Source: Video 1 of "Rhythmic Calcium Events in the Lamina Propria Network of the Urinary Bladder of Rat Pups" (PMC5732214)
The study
The authors image calcium in cells of the lamina propria, the layer just beneath the urothelium, in sheets of urinary bladder from rat pups up to postnatal day 21. They also test drugs acting on TRPV4 channels, on calcium stores and on purinergic signalling.

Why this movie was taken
The text cites a video with the basic description of calcium activity at low magnification (20x), so this is probably an untreated sheet; the caption does not say. Tissue was loaded with a calcium dye (Fluo-2 or Cal 520, which one is not stated; brighter when calcium rises) and filmed at 35-37°C by confocal microscopy. Capillaries and small blood vessels also take up the dye. Top left: grey fluorescence image with clock (0.00 to 120.76 s, about 0.24 s per frame) and 50 µm scale bar. Bottom left: unlabelled, black in the first and last frames, possibly processed calcium signal. Right: unlabelled coloured traces, absent at the start, probably fluorescence over time, one per cell or region.

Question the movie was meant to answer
Do cells in this layer show calcium changes, and if so, what is their timing and spatial pattern across the field?

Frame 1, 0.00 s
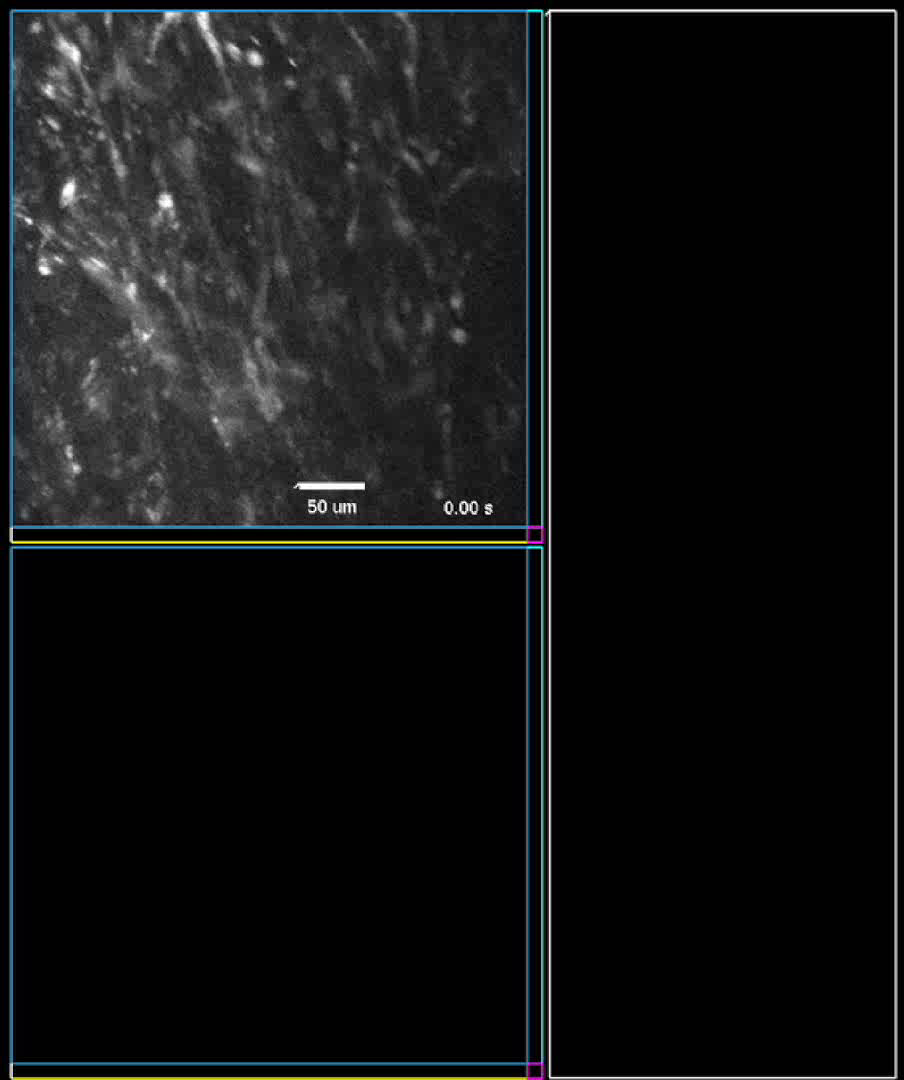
The lamina propria is the connective layer between the urothelium and the detrusor, where spindle-shaped and stellate interstitial cells (fibroblast- or myofibroblast-like) lie among capillaries, small vessels and nerve fibres. In other work, the stretched urothelium releases ATP, and suburothelial cells respond through purinergic receptors, with calcium released from IP3-sensitive stores and entering across the membrane, possibly including through TRPV4. Such cells could therefore relay signals between urothelium, nerves and muscle, and in neonatal bladders this layer may help drive spontaneous activity. The movie asks whether these cells raise their calcium, and whether they do so singly, in clusters or as a spreading wave.

At the start, the tissue holds many slender, elongated cells or processes tens of micrometres long, mostly running in one common direction, with small, rounded, brighter bodies scattered among them, densest on one side of the field. Some of the longer, broader strands may be capillaries, which also take up the dye. The steady glow gives only a starting level: a bright cell may have high calcium, more dye, or simply lie in focus, and the rounded bodies could be cell bodies, cells seen end-on or damaged cells. No trace has begun, so one frame cannot yet tell quiet cells from active ones.

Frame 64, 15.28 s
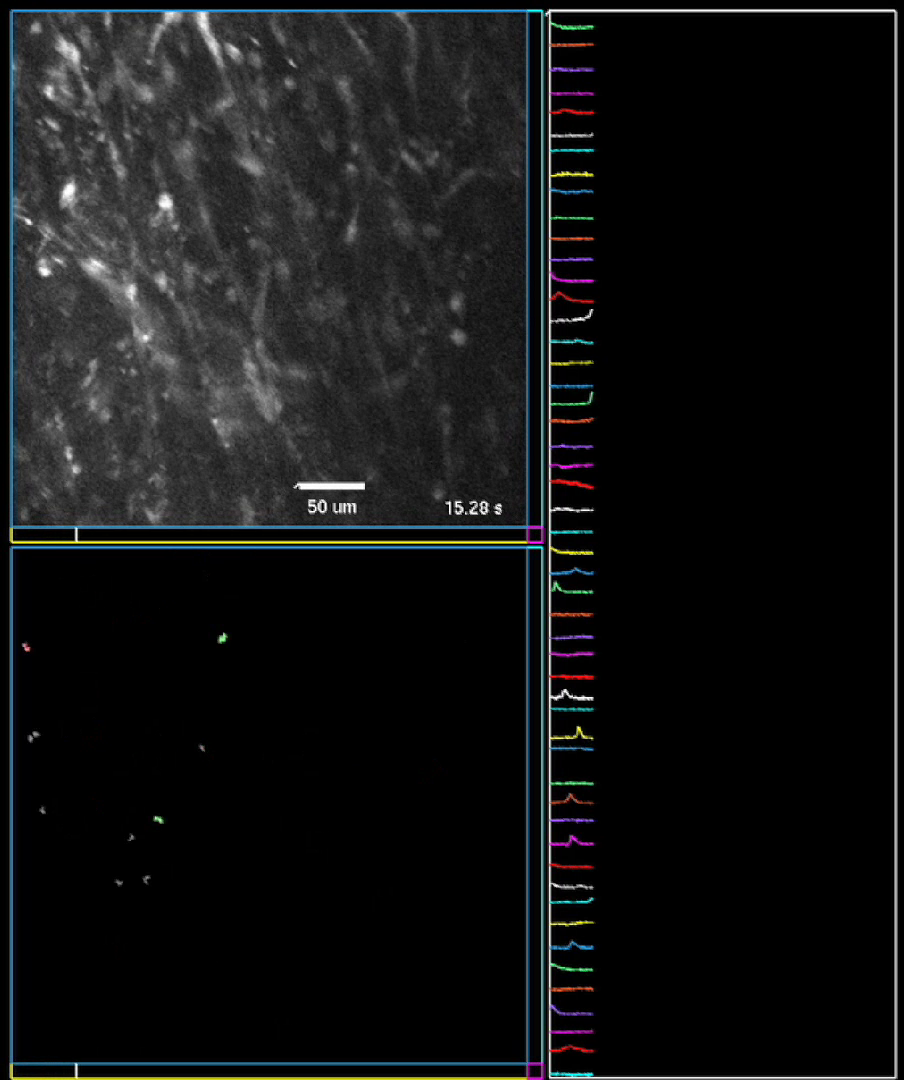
Individual cells in the lamina propria are firing brief, separate calcium transients. Of about fifty traces, most stay flat, while roughly ten rise once and return to baseline within a few seconds, peaking at different times. A few start high and fall, so those cells may have been caught mid-transient, though bleaching could contribute. Probable activity patches, only several micrometres across, appear in one place near 2.4 s and another, far away, near 10.2 s, with almost none at 7.8 or 12.6 s. This looks like asynchronous activity of single cells or parts of cells, not a travelling wave.

At 15.3 s, two traces climb steeply and several scattered patches light up on the side where rounded bodies are densest. That could be loose co-activation or coincidence, but slight tissue movement or focus shift might produce the faintest patches. The quick rise and slower fall in some traces would fit store release followed by pumping back, but calcium entry cannot be excluded.

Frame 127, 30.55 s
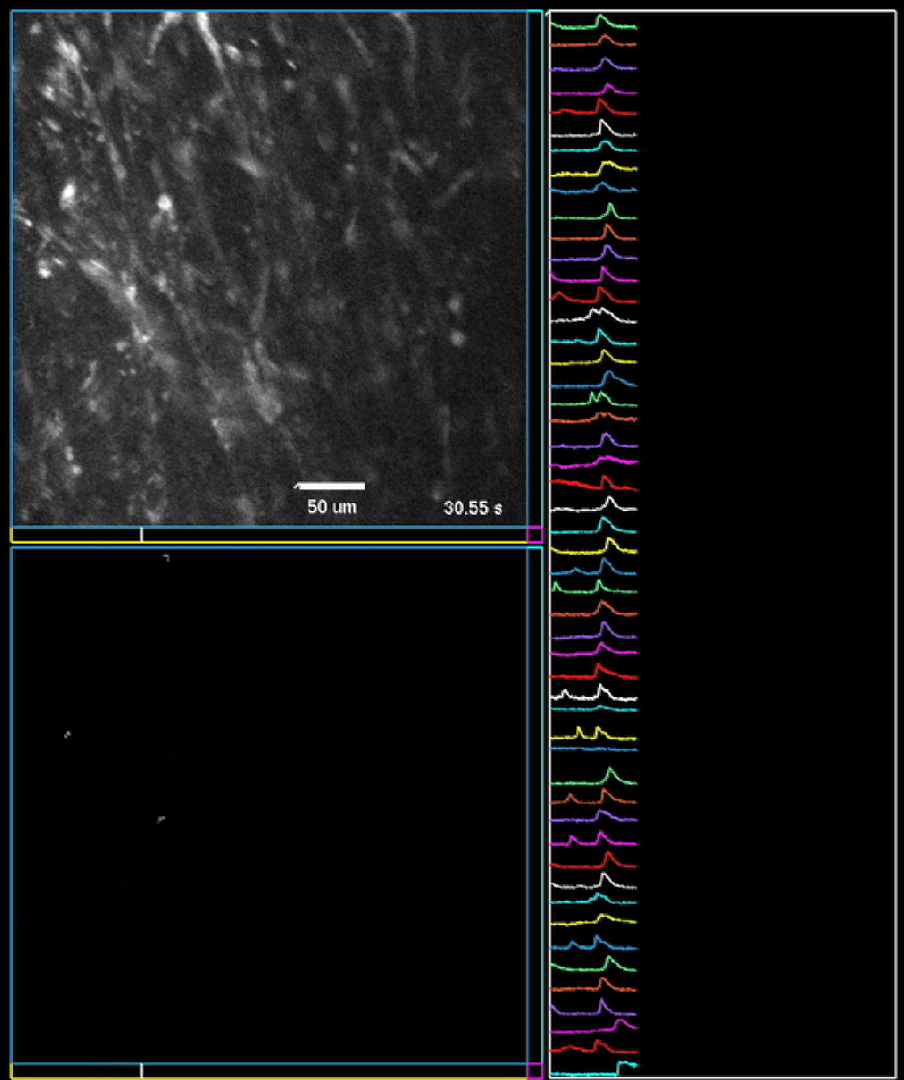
The lamina propria has switched from scattered single-cell firing to a calcium wave that recruits nearly every measured cell. The wave begins at about 16 s among the rounded bodies at one edge and crosses the field. It lights a strand more than 100 µm long in mid-field by 17.5-18 s and reaches the cells farthest from the rounded bodies at about 20-21 s. Calcium therefore rises about 1.5 s later for each 100 µm, or roughly 65 µm/s, then decays over several seconds. The two cells rising at 15.3 s peak again with the wave, but the front enters nearer the edge than they lie, so they are not obviously its source.

This steady delay would suit released ATP or IP3 and calcium passing through gap junctions, more than one simultaneous nerve signal. In cultured human suburothelial cells such waves mostly run slower, at a median near 10 µm/s, with a fast minority above 50 µm/s (PMC7432121).

The tissue also slides about 2 µm back toward the side the wave came from, starting just after calcium rises there, then relaxes by about 25 s. Contractile cells in or beneath this layer probably shorten with the wave, and some of the activated strands could themselves be muscle. The order of calcium rise persists when this shift is allowed for, so movement alone does not explain it.

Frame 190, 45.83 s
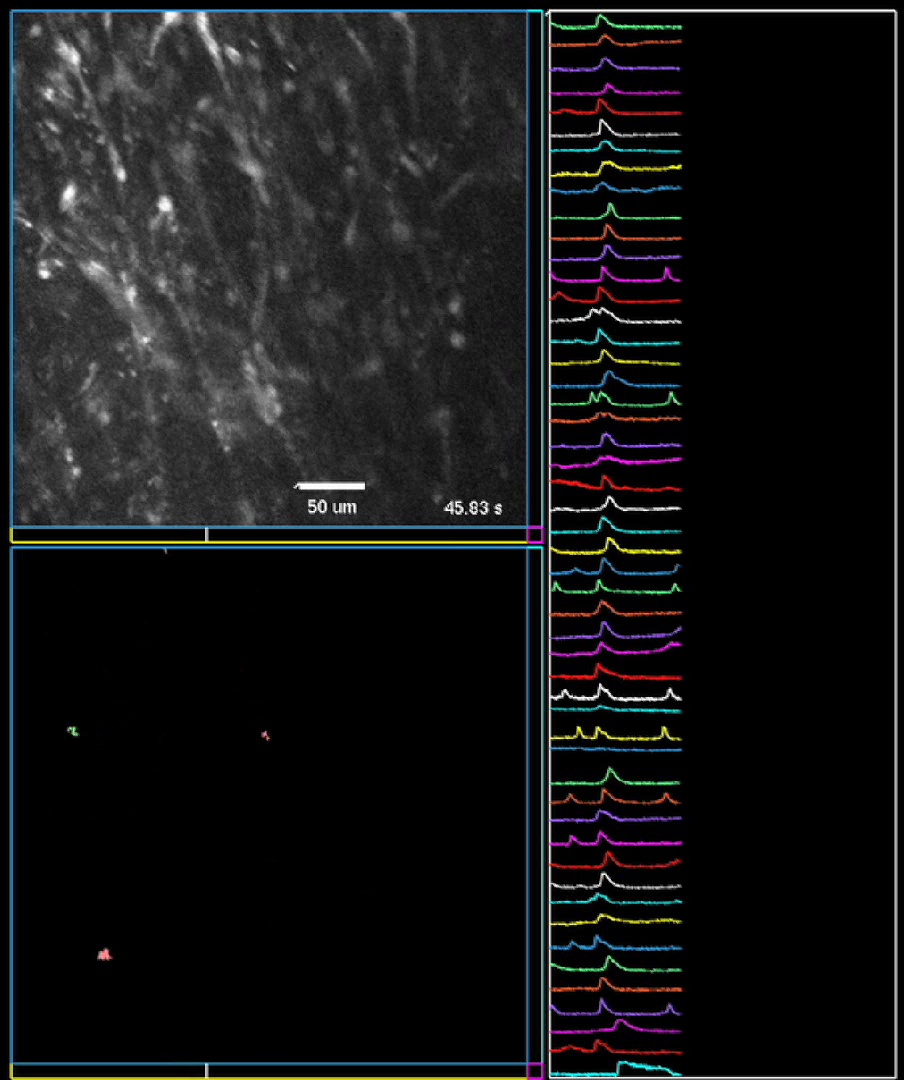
The lamina propria has fallen back from its shared event into a lull, then resumed firing in a small set of cells. Most traces stay near baseline from about 25 to 39 s, then about seven show discrete transients at roughly 40-44 s. Most of these cells had also fired, or begun in a falling phase, before the group event, so the movie now suggests a repeatedly active subset among cells that responded only to the shared event. These transients last only a few seconds. Active patches about 10 µm or less wide appear at distant sites, without a clear front.

The pause may reflect store refilling or recovery of IP3 or purinergic receptors, although too few cycles are visible to establish a refractory period. The renewed cluster could be a prelude to another group event, or simply similar recovery times. A few traces climb more gradually by 45.8 s, perhaps from slower calcium entry or focus drift.

One late responder, which rose near 24 s, stays elevated until about 42 s. Structures matching its timing lie at the edge where the wave entered, yet they responded some 7 s after it passed. One of them ripples about every 3 s while raised, so repeated release, and not only prolonged entry or slow clearance, probably holds its calcium up.

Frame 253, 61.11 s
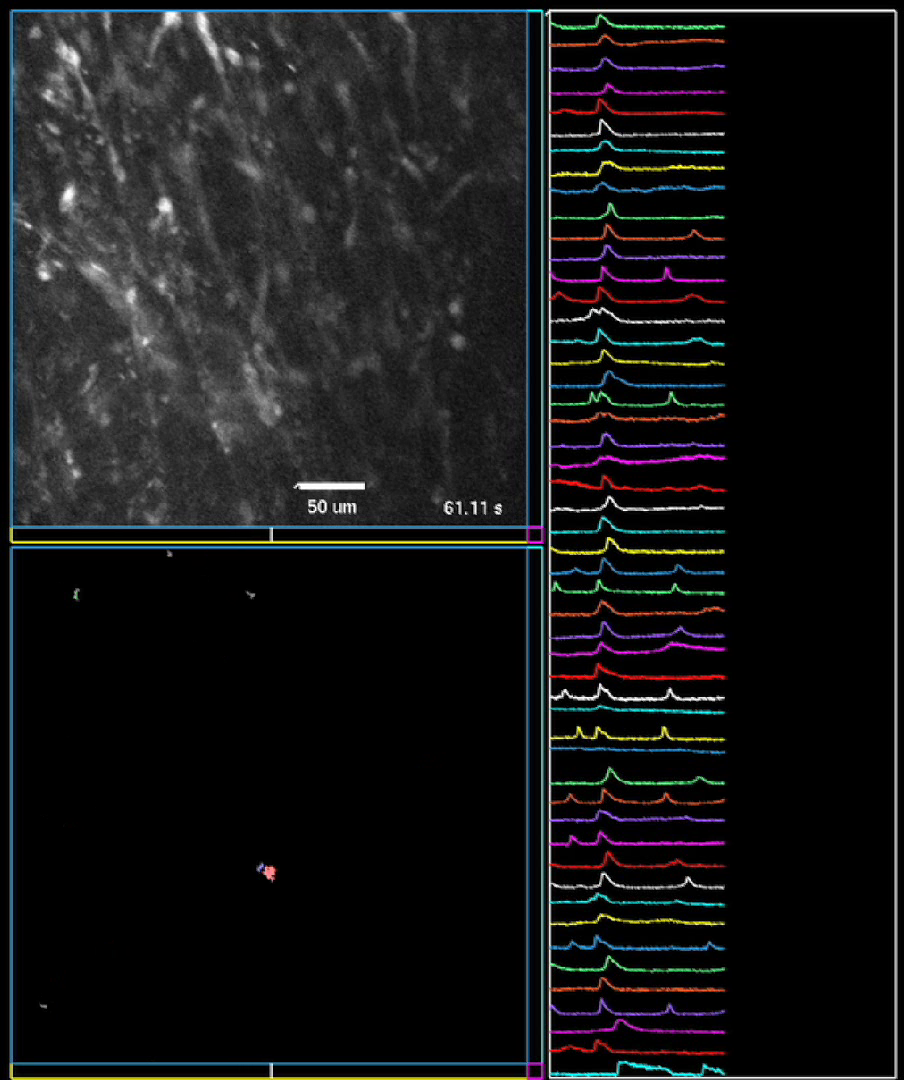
The lamina propria stays in its uncoordinated mode: cells fire one after another, without another shared event. About six to eight clear transients peak between roughly 48 and 56 s. Active patches about 10 µm wide appear at separate sites, with almost none at 58.7 s, and show no advancing front. The cluster at 40-44 s therefore did not lead into a group event over the next 15 s or more.

Several cells that had previously risen only with the group now fire alone, blurring my earlier split between a repeatedly active subset and group-only responders. Many cells probably can generate their own transients, with different excitability or recovery times. Intervals of roughly 20-40 s after the group event could reflect store refilling or receptor recovery.

At least three of the climbs I noted at 45.8 s became peaks and fell, making focus drift unlikely for those. The late responder rose abruptly again near 54 s, after returning almost to baseline, and its neighbour again ripples about every 2-3 s while raised. These edge structures therefore switch on for several seconds without any shared event, which fits bursts of repeated release.

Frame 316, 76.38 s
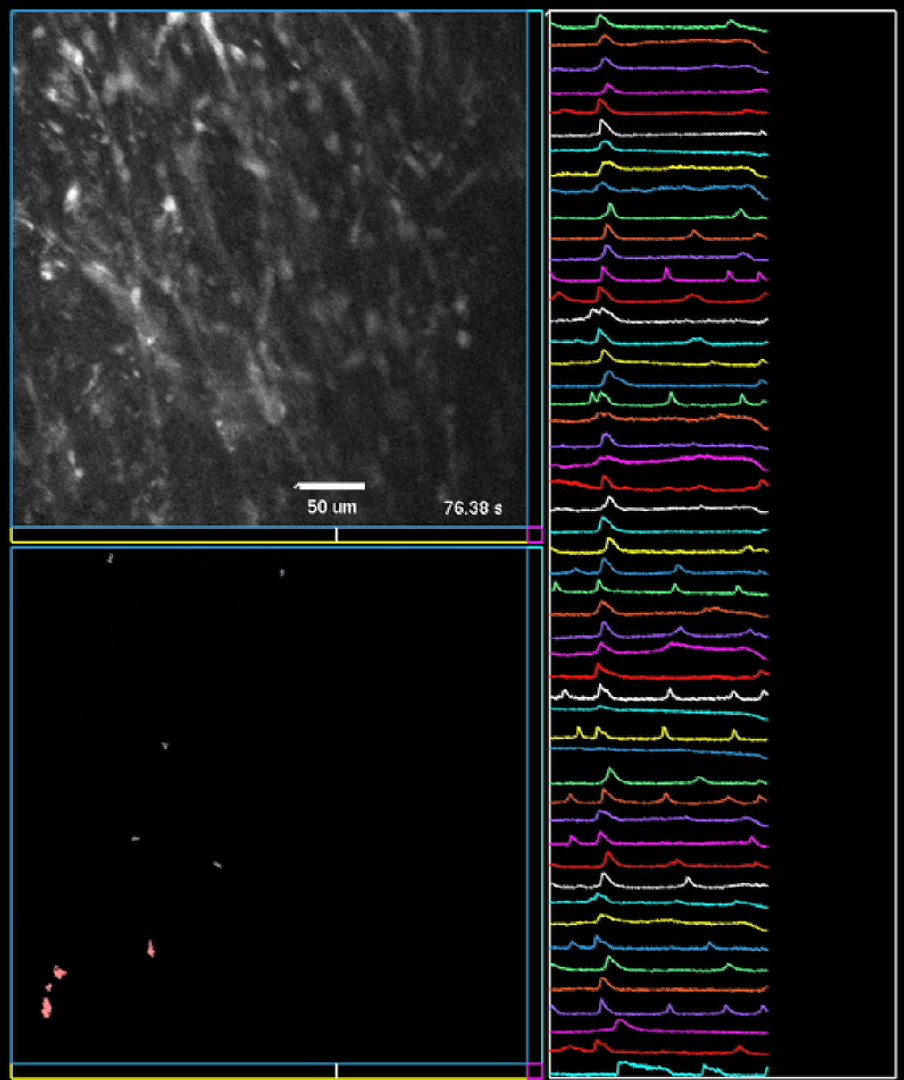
The most active lamina propria cells fire again, and then a second, weaker wave crosses the tissue in the reverse direction. At least six cells that fired at about 40-44 s produce new transients at about 62-67 s. Their intervals of roughly 20-25 s fit the recovery-time idea I raised at 45.8 s, probably set by store refilling or receptor recovery.

From about 70 s calcium rises first in cells farthest from the rounded bodies, reaches the long mid-field strand by about 73 s, and fades among the rounded bodies by about 75-76 s. The speed, near 60 µm/s, resembles the first wave, about 55 s earlier, but fewer than half the traces rise. The tissue can thus conduct either way, so the first direction was not fixed by its structure. By 76.4 s activity is mainly in the edge structures that also answered late the first time.

The tissue again slides toward the side the wave came from, now 3-4 µm the opposite way. This shift begins at about 68-69 s, before most of the calcium rises in view, probably because cells outside the field are already contracting. Several traces dip together as cells move through focus. Stretch ahead of the front could help trigger cells, but the movie does not test that.

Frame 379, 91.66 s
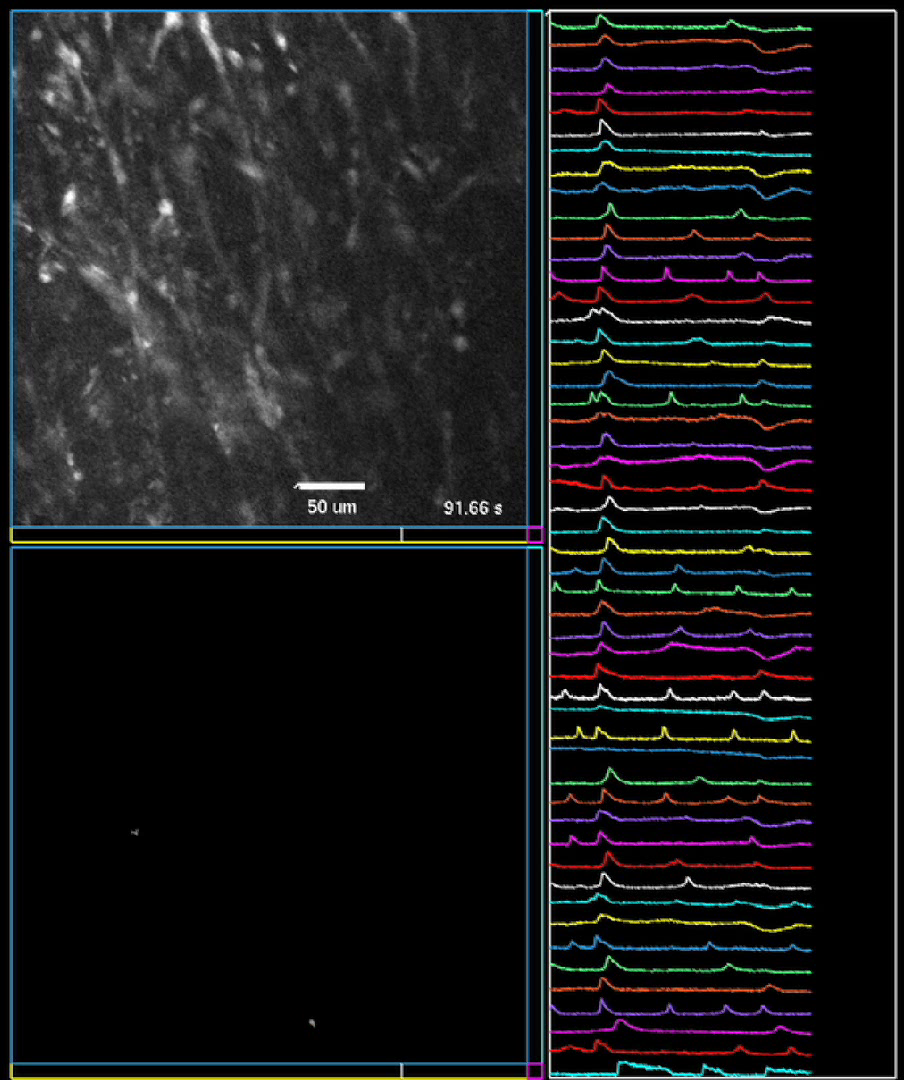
The lamina propria completes its second, weaker wave and settles into another lull, apart from a few cells still firing at their own pace. The small rises near 74-77 s last only a few seconds, while about ten other traces sink and recover over roughly 10 s. The tissue slides most of the way back by about 86 s, on the same schedule as these slow dips, so they fit cells moving out of and into focus as contractile cells shorten and relax. The sharper rises are more likely calcium signals, though movement could still trigger some.

About five cells fire together near 85 s, mostly 19-21 s after their last transients. All lie near the edge where the first wave entered and the second faded, and none was clearly recruited by the second. Their rhythm therefore ran on undisturbed. Others that fired at 62-67 s, farther into the field, joined after only about 8-12 s and then stay quiet. So recovery probably lowers excitability rather than blocking firing outright, and a joint response may reset the cell's timing.

One cell that peaked late in the first event is late again, near 81 s, although the two waves ran in opposite directions. Its place along the route cannot explain this; slow or weak coupling, or a slow internal response, probably does. Almost no active patches appear from about 86.6 s.

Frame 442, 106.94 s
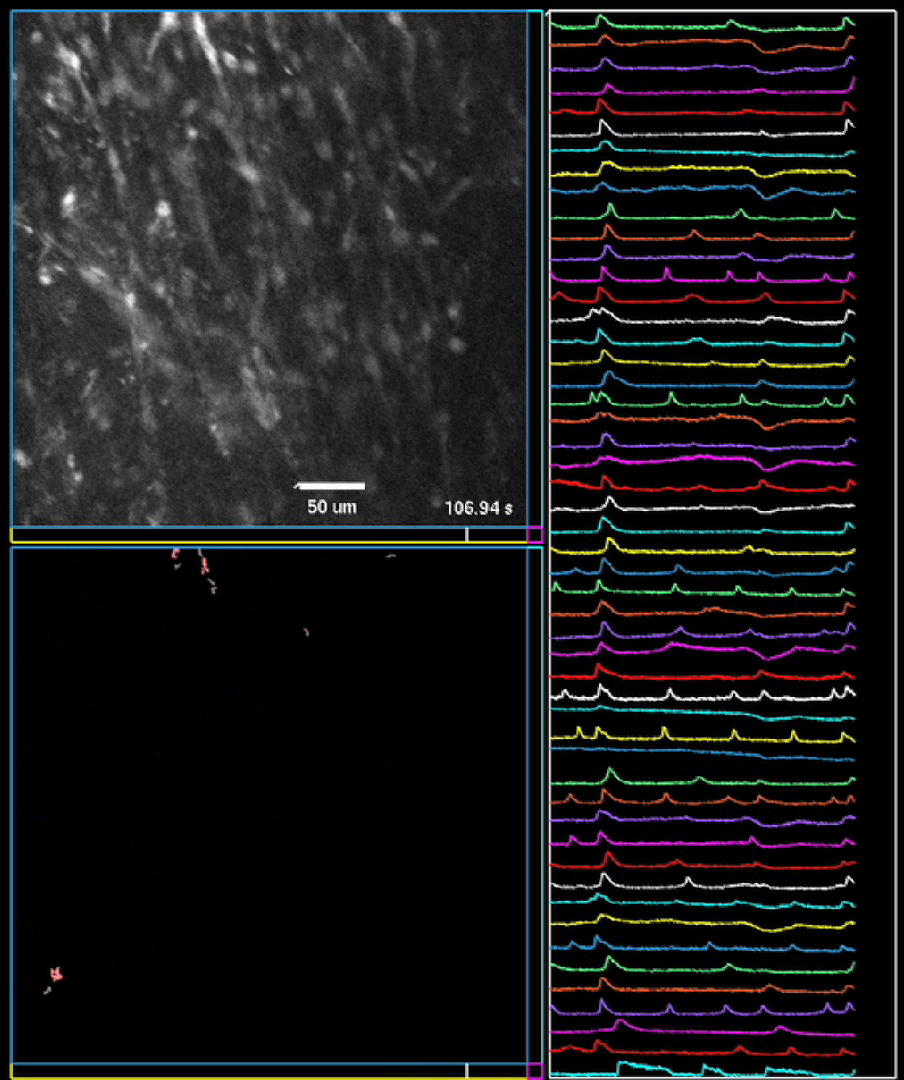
The lamina propria launches a third shared calcium event, about 30 s after the second and 85 s after the first, so joint activation recurs but without a steady beat. The wave again starts at the rounded-body edge, as the first did and the second did not. A row of cells there lights up at about 102 s, the long mid-field strand by about 104 s, and the farthest responders at about 106-107 s. That is about 70 µm/s, close to the other two waves, and fits released ATP or gap-junction spread. About four-fifths of the traces rise, somewhat fewer and mostly smaller than in the first event.

Several cells fire alone at about 96-100 s, and most fire again with the wave after only 5-8 s, supporting lowered excitability rather than an absolute block. They lie roughly 50-150 µm inside the edge where the wave enters, so they are probably excitable cells that it later met and not its source.

The slow group dips of the second event are absent, favouring real calcium rises. The tissue does slide 2-3 µm back toward the entry side, starting at about 102.5 s, just after calcium rises there. Direction of pull has reversed along with direction of the wave, which links contraction to the wave more strongly than either event alone.

